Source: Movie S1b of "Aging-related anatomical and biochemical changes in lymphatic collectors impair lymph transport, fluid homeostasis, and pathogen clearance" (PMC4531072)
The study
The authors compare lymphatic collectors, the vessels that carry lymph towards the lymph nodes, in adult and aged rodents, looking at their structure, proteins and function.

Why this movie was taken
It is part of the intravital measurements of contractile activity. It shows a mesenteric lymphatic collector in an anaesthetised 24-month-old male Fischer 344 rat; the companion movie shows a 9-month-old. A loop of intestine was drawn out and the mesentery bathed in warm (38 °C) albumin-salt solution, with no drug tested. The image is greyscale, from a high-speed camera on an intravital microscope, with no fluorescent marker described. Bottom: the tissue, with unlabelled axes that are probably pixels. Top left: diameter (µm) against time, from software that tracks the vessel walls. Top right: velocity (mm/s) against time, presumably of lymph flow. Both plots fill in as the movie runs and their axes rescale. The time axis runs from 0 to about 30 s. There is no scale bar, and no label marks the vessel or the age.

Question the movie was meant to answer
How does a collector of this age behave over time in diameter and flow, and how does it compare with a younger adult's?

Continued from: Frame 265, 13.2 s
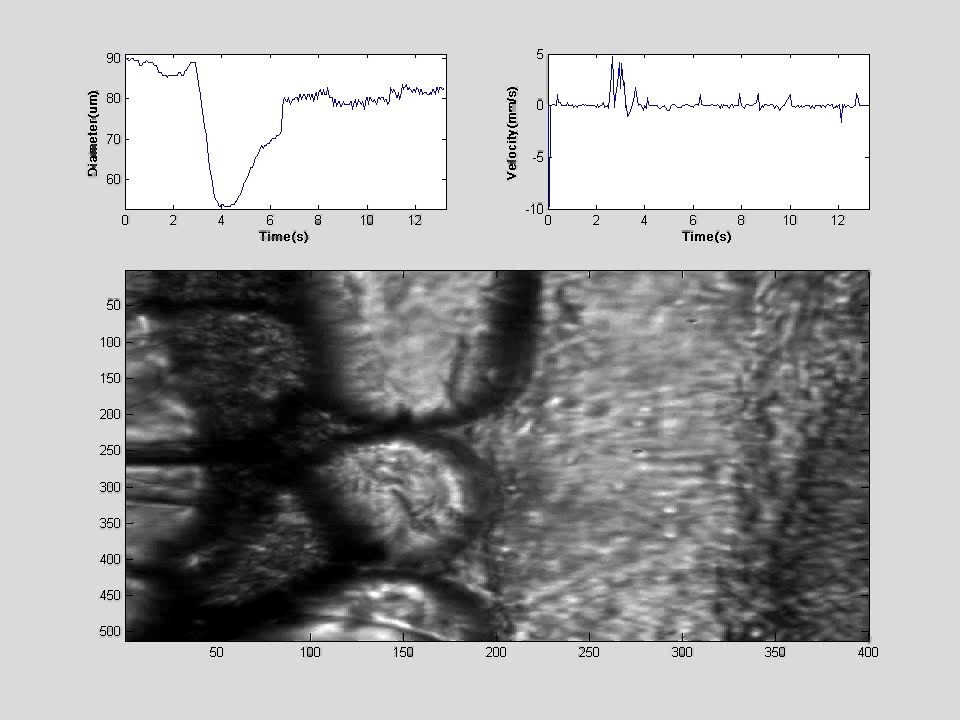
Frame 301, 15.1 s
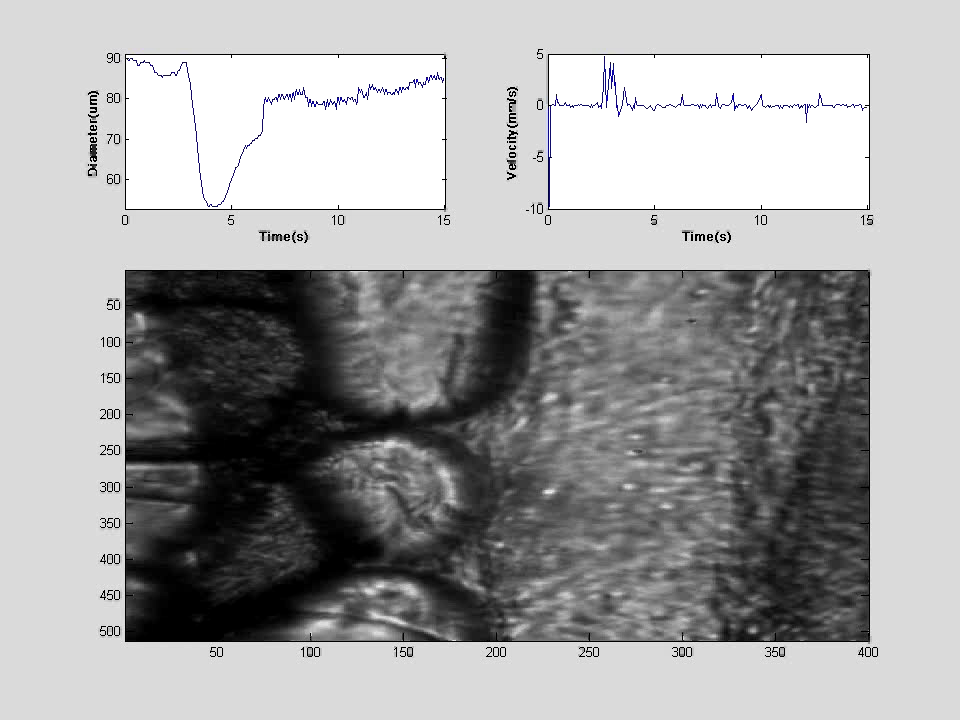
The collector is still in diastole and nearly full when another pulse of lymph arrives, with no second squeeze 12 s after the first began. From 13 to 14.8 s specks creep from the upper toward the lower adipocyte by only a few hundredths of a mm/s. At about 14.9 s they all start forward together and reach roughly 0.15 mm/s, and the walls part by about another 1 µm. The stationary texture of the wall and adipocytes does not follow, so this is lymph moving inside the vessel. The velocity trace stays near zero throughout, so it cannot register flow this gentle.

Diameter creeps from about 82 µm to 85 or 86 µm near 14.7 s, then eases to about 84 µm. Wall positions suggest that the segment already stood near 84 µm after the 9 s pulse and hardly changed until now; much of the recorded creep may be the tracker catching up. Filling therefore seems to come in small pulses rather than as a steady trickle, as would suit an upstream segment that twitches or is squeezed by the gut.

The segment is back near its quiet size of about 86 µm before the first inflow pulse. That filling alone has not yet triggered a beat.

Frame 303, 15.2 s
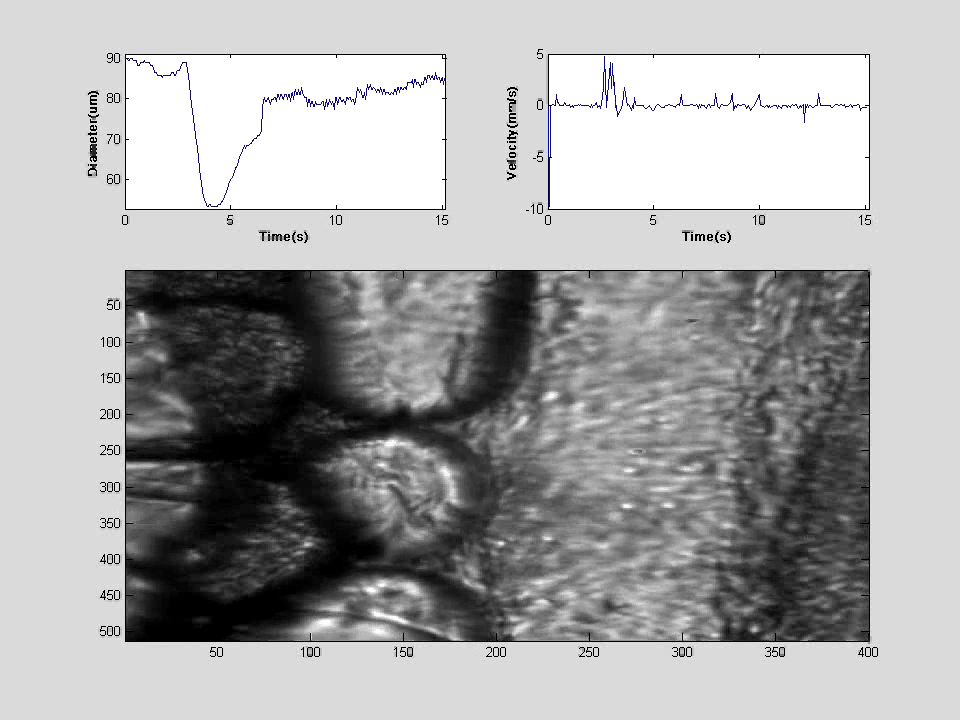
The collector remains in diastole with no second squeeze while a pulse of lymph passes through it. Bright specks across mid-lumen, one of them sometimes appearing paired, move together in successive steps toward the lower adipocyte, at roughly 0.15 mm/s. The adipocytes and the fine texture of the wall stay put, so the mesentery is not sliding and the specks are carried in lymph. The direction is that of the flow around the first beat, which makes it probably the downstream one.

The velocity trace stays near zero, so it misses flow at this speed. Such flow is several times faster than the slow drift of a resting vessel but far gentler than the pulses around the squeeze; a weak push from an upstream neighbour or pressure from the gut could drive it. It adds perhaps 1 µm to the vessel's width, and diameter stays near 84 µm, within its ripple. So most of the lymph passes on rather than accumulating, and the muscle shows no response yet.

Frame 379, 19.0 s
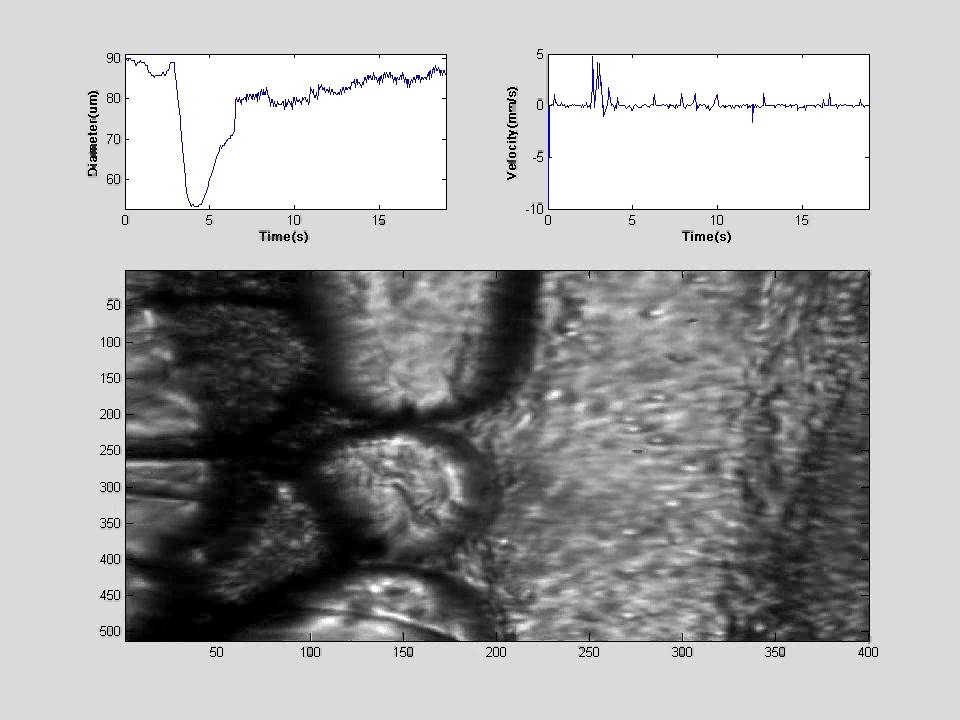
The collector's lymph pulse ends and the segment comes to rest almost at its pre-beat size, yet its muscle still fires no second squeeze, about 16 s after the first began. The specks stop abruptly near 15.75 s, step back a few micrometres, then make a second, weaker advance toward the lower adipocyte from 16.2 s at about 0.04 mm/s. They halt near 17.5 s and afterwards only settle back slightly. The trace registers neither advance clearly, giving only blips of about 1 mm/s or less near 16.3, 16.7 and 18.5 s.

Diameter hovers around 85 µm, dips to about 83 µm near 16.8 s, then climbs to 87 or 88 µm near 18.4 s and ends near 86 µm. The walls show no matching dip or climb; after 17 s their spacing is steady, so refilling is practically complete. Short filling alone therefore explains the continued pause less well. Slow intrinsic pacemaking, or the need for a larger stretch or a conducted signal, becomes likelier.

The abrupt stop and small backstep would suit a valve closing or an upstream push ending, but no valve is in view to decide.

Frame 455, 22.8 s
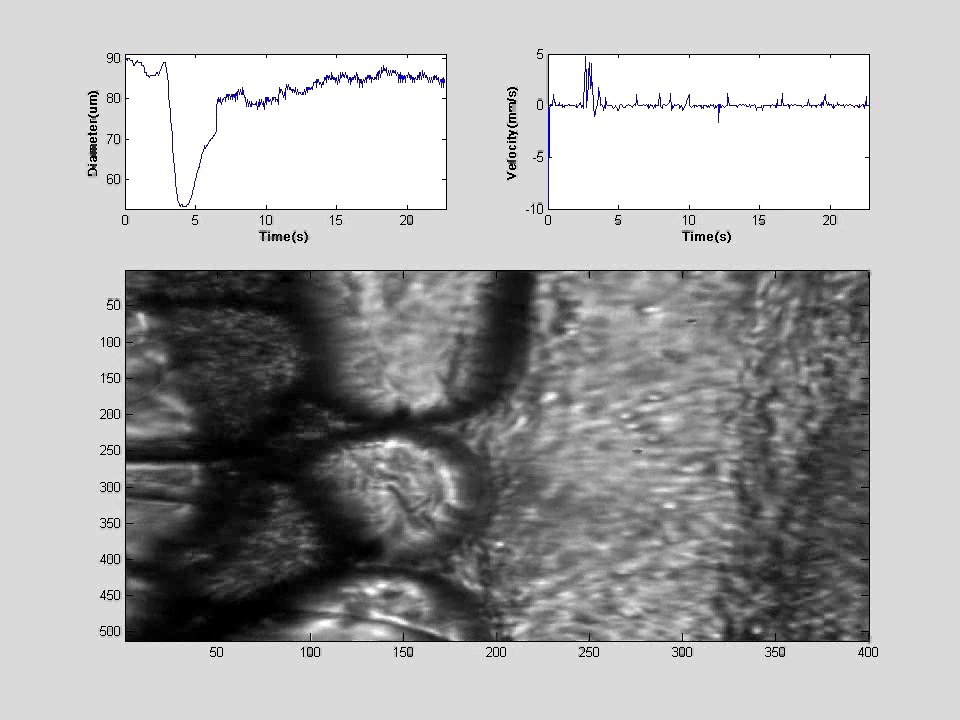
The collector remains in diastole, and its filling has levelled off: almost 20 s after its only squeeze began, the muscle has not fired again. Diameter ripples around 85 µm and ends near 84 µm, slightly below its 18.4 s peak. Inflow probably now roughly balances outflow, or has nearly stopped; the small decline is too close to the ripple to show rising tone. A gap this long is slower than about three beats per minute, whereas rat mesenteric collectors in other studies often beat several times a minute, so infrequent pacemaking looks like this segment's weakness more than depth of squeeze, though age cannot be blamed from one vessel.

Velocity stays near zero, with isolated blips near 19.7 and 22.6 s, and specks remain clustered in mid-vessel, arguing against sustained transport.

Between the adipocytes, grainy texture keeps changing while the cells' own texture persists. Red cells flowing through small blood vessels could explain this, though noise in these dim patches could too.

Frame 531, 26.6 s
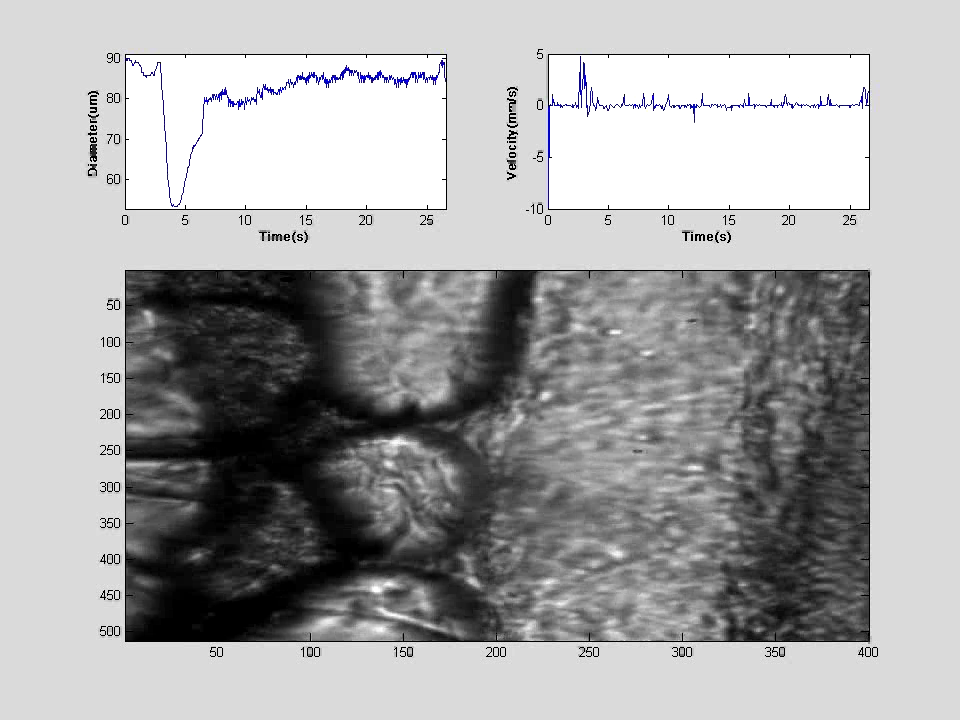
The collector's long diastole seems to be ending in the same order as before: lymph moves, the segment widens, then the muscle may begin to shorten. Specks that had lain still for about 5 s start together near 25.55 s, toward the lower adipocyte, and pass 0.5 mm/s by 26.0 s. Diameter ripples around 85 µm until about 25.8 s, climbs to nearly 90 µm by 26.2 s, then drops to about 84 µm. That drop exceeds the ripple, but one short fall does not yet prove a second squeeze, and the adipocytes still lie displaced away from the lumen rather than drawn in.

Velocity climbs to nearly 2 mm/s, dips and rises again, with the earlier pulses' sign but less than half their peak.

As before the first beat, lymph leads by about 0.8 s and widening by about 0.6 s. Filling to 85 µm did not trigger the muscle, nor did the lymph pulses near 9 and 15 s, although the 9 s one stretched the wall about as much. So abrupt stretch alone seems not enough; the segment may have to pass nearly 89 µm, or a conducted signal may arrive with the pulse. If this is a beat, the interval is about 23.5 s, or 2.5 per minute.

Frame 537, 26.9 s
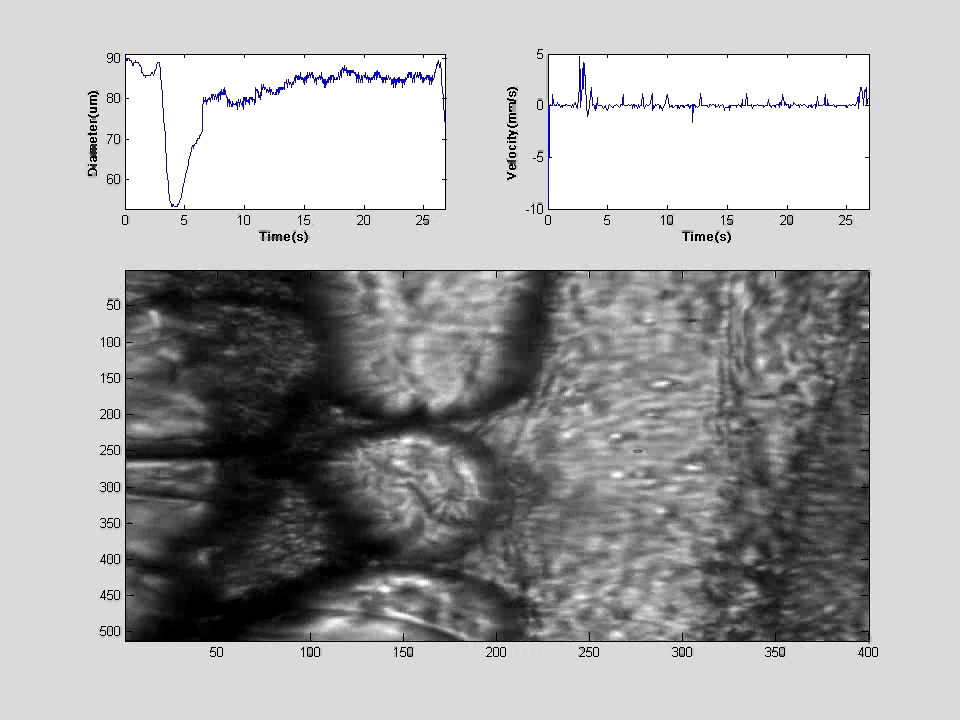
The collector is now clearly in its second systole: the wall muscle is shortening and emptying the segment. Diameter falls from about 84 to 74 µm and is still dropping at roughly 40 µm/s, much as early in the first beat. The adipocytes and far wall close in on the lumen from both sides, and lines sharpen along the far wall again, which settles the doubt left at 26.6 s. If the vessel stays round, about 30% of the segment's volume has gone since the peak near 26.2 s.

The interval is thus about 23.5 s, slow pacing from one pair of beats, while the muscle's shortening speed seems preserved.

Velocity shows another pulse of nearly 2 mm/s before falling back, weaker than in the first squeeze. Bright specks become numerous, probably immune cells arriving in lymph. They can be followed over a few moments at the end, moving from the upper toward the lower adipocyte at roughly 0.4 mm/s. The squeeze therefore drives lymph the same way as the inflow that preceded it, so this is very probably the downstream direction, although no valve is in view.

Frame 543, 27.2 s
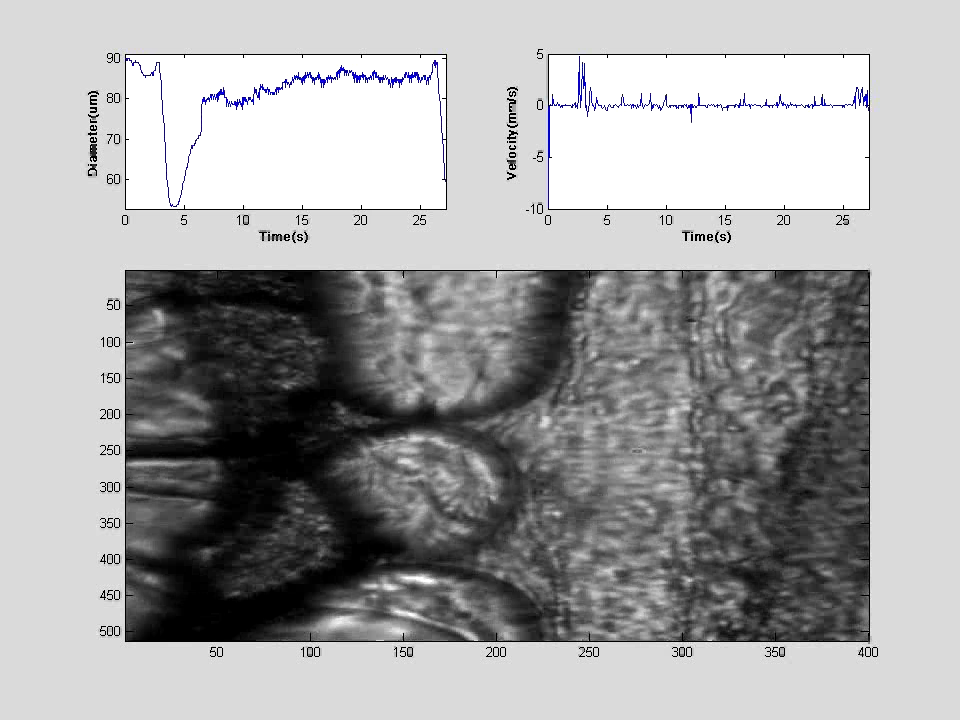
The collector is in mid-systole of its second beat, and the muscle shortens as fast as it did in the first. Diameter falls from about 74 to 59 µm at roughly 50 µm/s and is still dropping, about a third below the peak near 26.2 s. If the vessel stays round, some 55% of the segment's volume has gone. Both walls keep converging with the adipocytes, and paired lines now run along most of the far wall, probably wall thickening or folding as the circumference shrinks. Once triggered, this muscle seems to contract fully; the long pause has not visibly weakened it.

Velocity gives one last pulse of about 1.5 mm/s, then returns to about zero while narrowing continues, as in the first beat. The specks that can be followed still travel toward the lower adipocyte at about 0.4 to 0.5 mm/s until at least 26.9 s, so ejection does not simply stop. As they pass on they become sparse, and the thickened, moving wall hides them, which probably leaves the tracker too little to measure. Nothing shows lymph leaving toward both ends.

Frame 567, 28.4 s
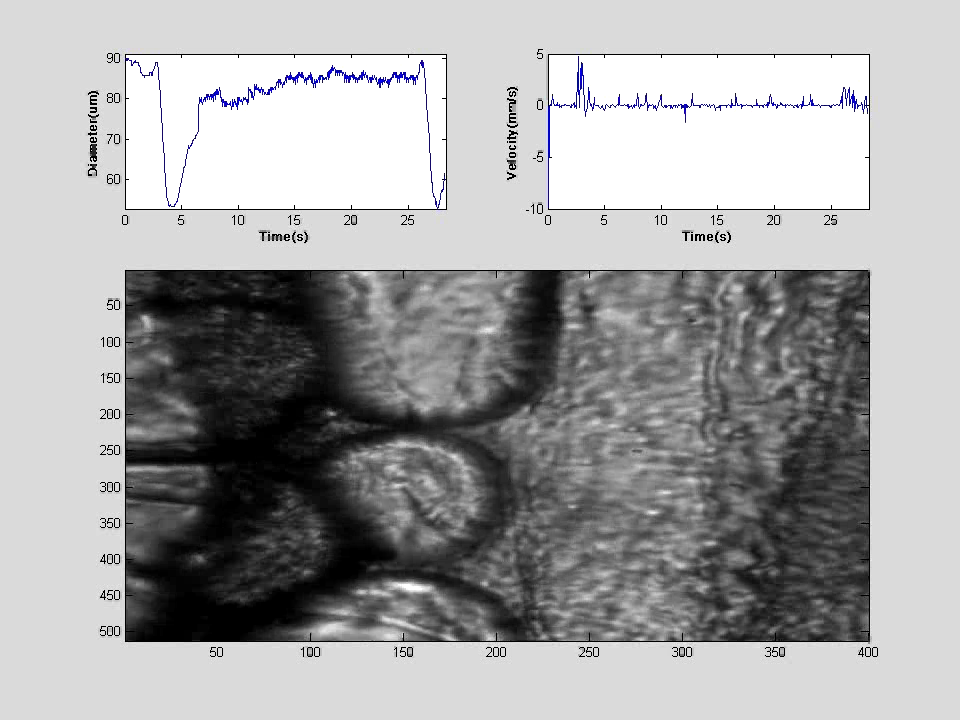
The collector completes its second squeeze and turns into diastole, and as it turns, lymph briefly flows backward. Diameter falls from 59 µm to about 53 µm near 27.6 s, then reaches about 62 µm by the end, while the far wall moves out and the adipocytes withdraw from the lumen. Both beats narrow the vessel by about 40%, or roughly 64% of its volume if round. The shared minimum suggests that each beat activates the muscle fully, until short muscle length or the compressed wall limits it.

Specks beside the adipocytes still move forward near 27.4 s. From about 27.5 to 27.8 s a clear one runs back toward the upper adipocyte at up to roughly 0.2 mm/s, over about 50 to 60 µm, then turns and passes 0.4 mm/s forward by 28.05 s. The reflux begins as narrowing ends, so falling pressure in the relaxing segment probably draws lymph back until a valve downstream closes; filling then comes from upstream. So small a reflux argues against gross valve failure. The trace, flickering between about 1 and −0.7 mm/s, catches this only roughly.

Reopening averages about 10 to 15 µm/s, far slower than the squeeze, consistent with gradual cross-bridge detachment plus elastic recoil. At 2.5 beats per minute, this segment would eject about 1.6 times its filled volume per minute, so pumping seems limited by rate rather than depth.

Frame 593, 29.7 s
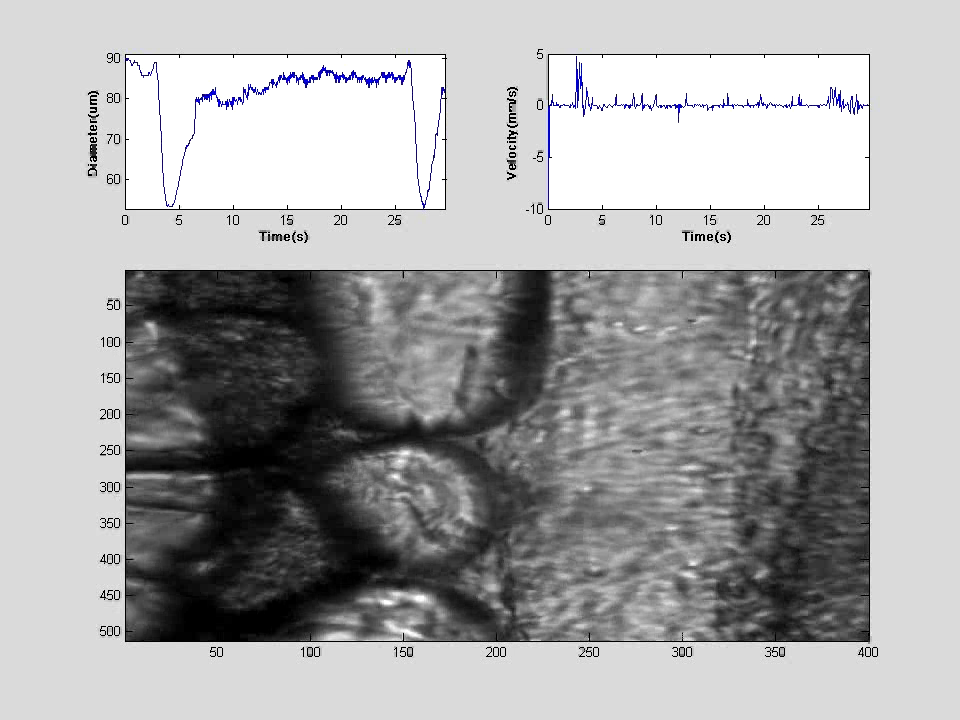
The collector is in early diastole after its second beat, and lymph runs in from the upstream side as the muscle relaxes. The segment opens from about 62 to 82 µm by 29.3 s, then levels near 81 µm. The far wall moves out, its folds flatten and the adipocytes withdraw, confirming real widening. If the vessel stays round, about three quarters of the ejected volume is back within 2 s.

Reopening at nearly 20 µm/s looks much faster than after the first beat, but there the tracker under-read the vessel until its jump at 6.5 s. Judged by the walls themselves, this recovery is only moderately quicker, so the muscle's relaxation is broadly alike in both beats.

Specks move steadily from the upper toward the lower adipocyte, at about 0.3 to 0.4 mm/s near 28.5 s and 0.2 mm/s near 29.2 s, then slow as the diameter levels. A row of them enters beside the upper adipocyte at the end, probably immune cells in lymph. Velocity flickers within about ±1 mm/s and does not show this inflow clearly. Relaxation looks competent; infrequent firing remains the clearest limit, but only the younger vessel's recording can test an age difference.

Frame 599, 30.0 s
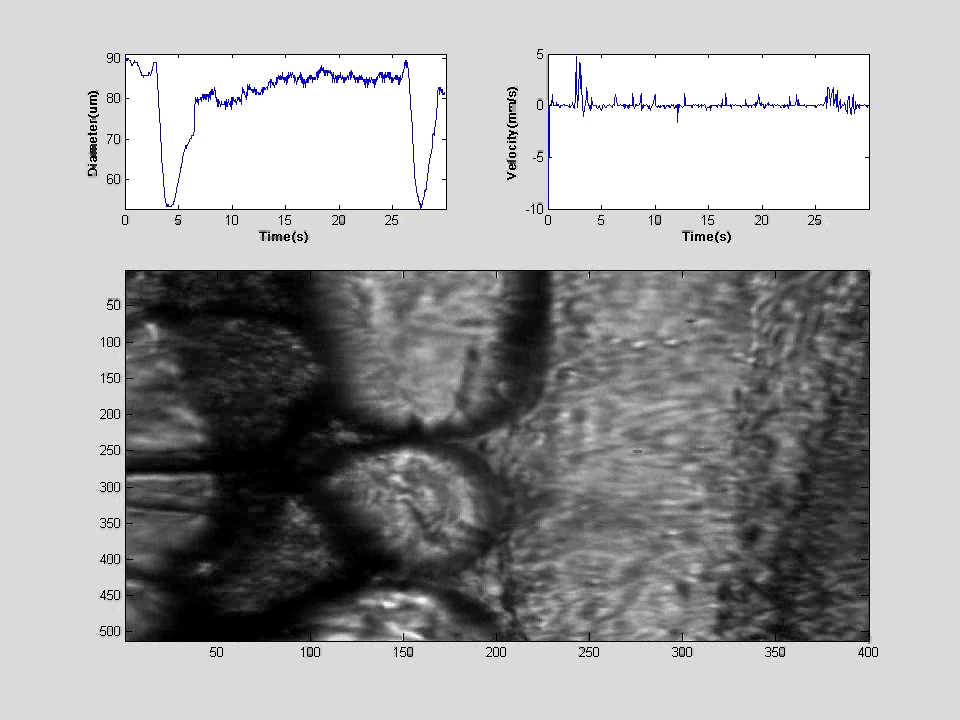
The collector rests in diastole after its second beat, holding about 81 to 82 µm, while its lymph creeps rather than stands still. A row of bright specks spanning mid-lumen beside the upper adipocyte advances together toward the middle and lower adipocytes and slows as it goes. The adipocytes slide only slightly the same way, so the specks are probably immune cells carried in lymph. They move at roughly 0.05 mm/s relative to the tissue, too little for the near-zero velocity trace to resolve. Because diameter is steady, lymph is probably leaving about as fast as it enters. All the clear flow in this recording has run in this direction, in both squeezes and every refilling, apart from brief or slow backward swings, so it is very probably downstream, although no valve is visible.

Over 30 s, this aged segment gave two deep beats about 23.5 s apart. The fastest transport was bunched around them, with a few gentle pulses between. Its squeeze and relaxation look intact; infrequent firing is the apparent limit. Whether age causes this requires the 9-month recording and more vessels.

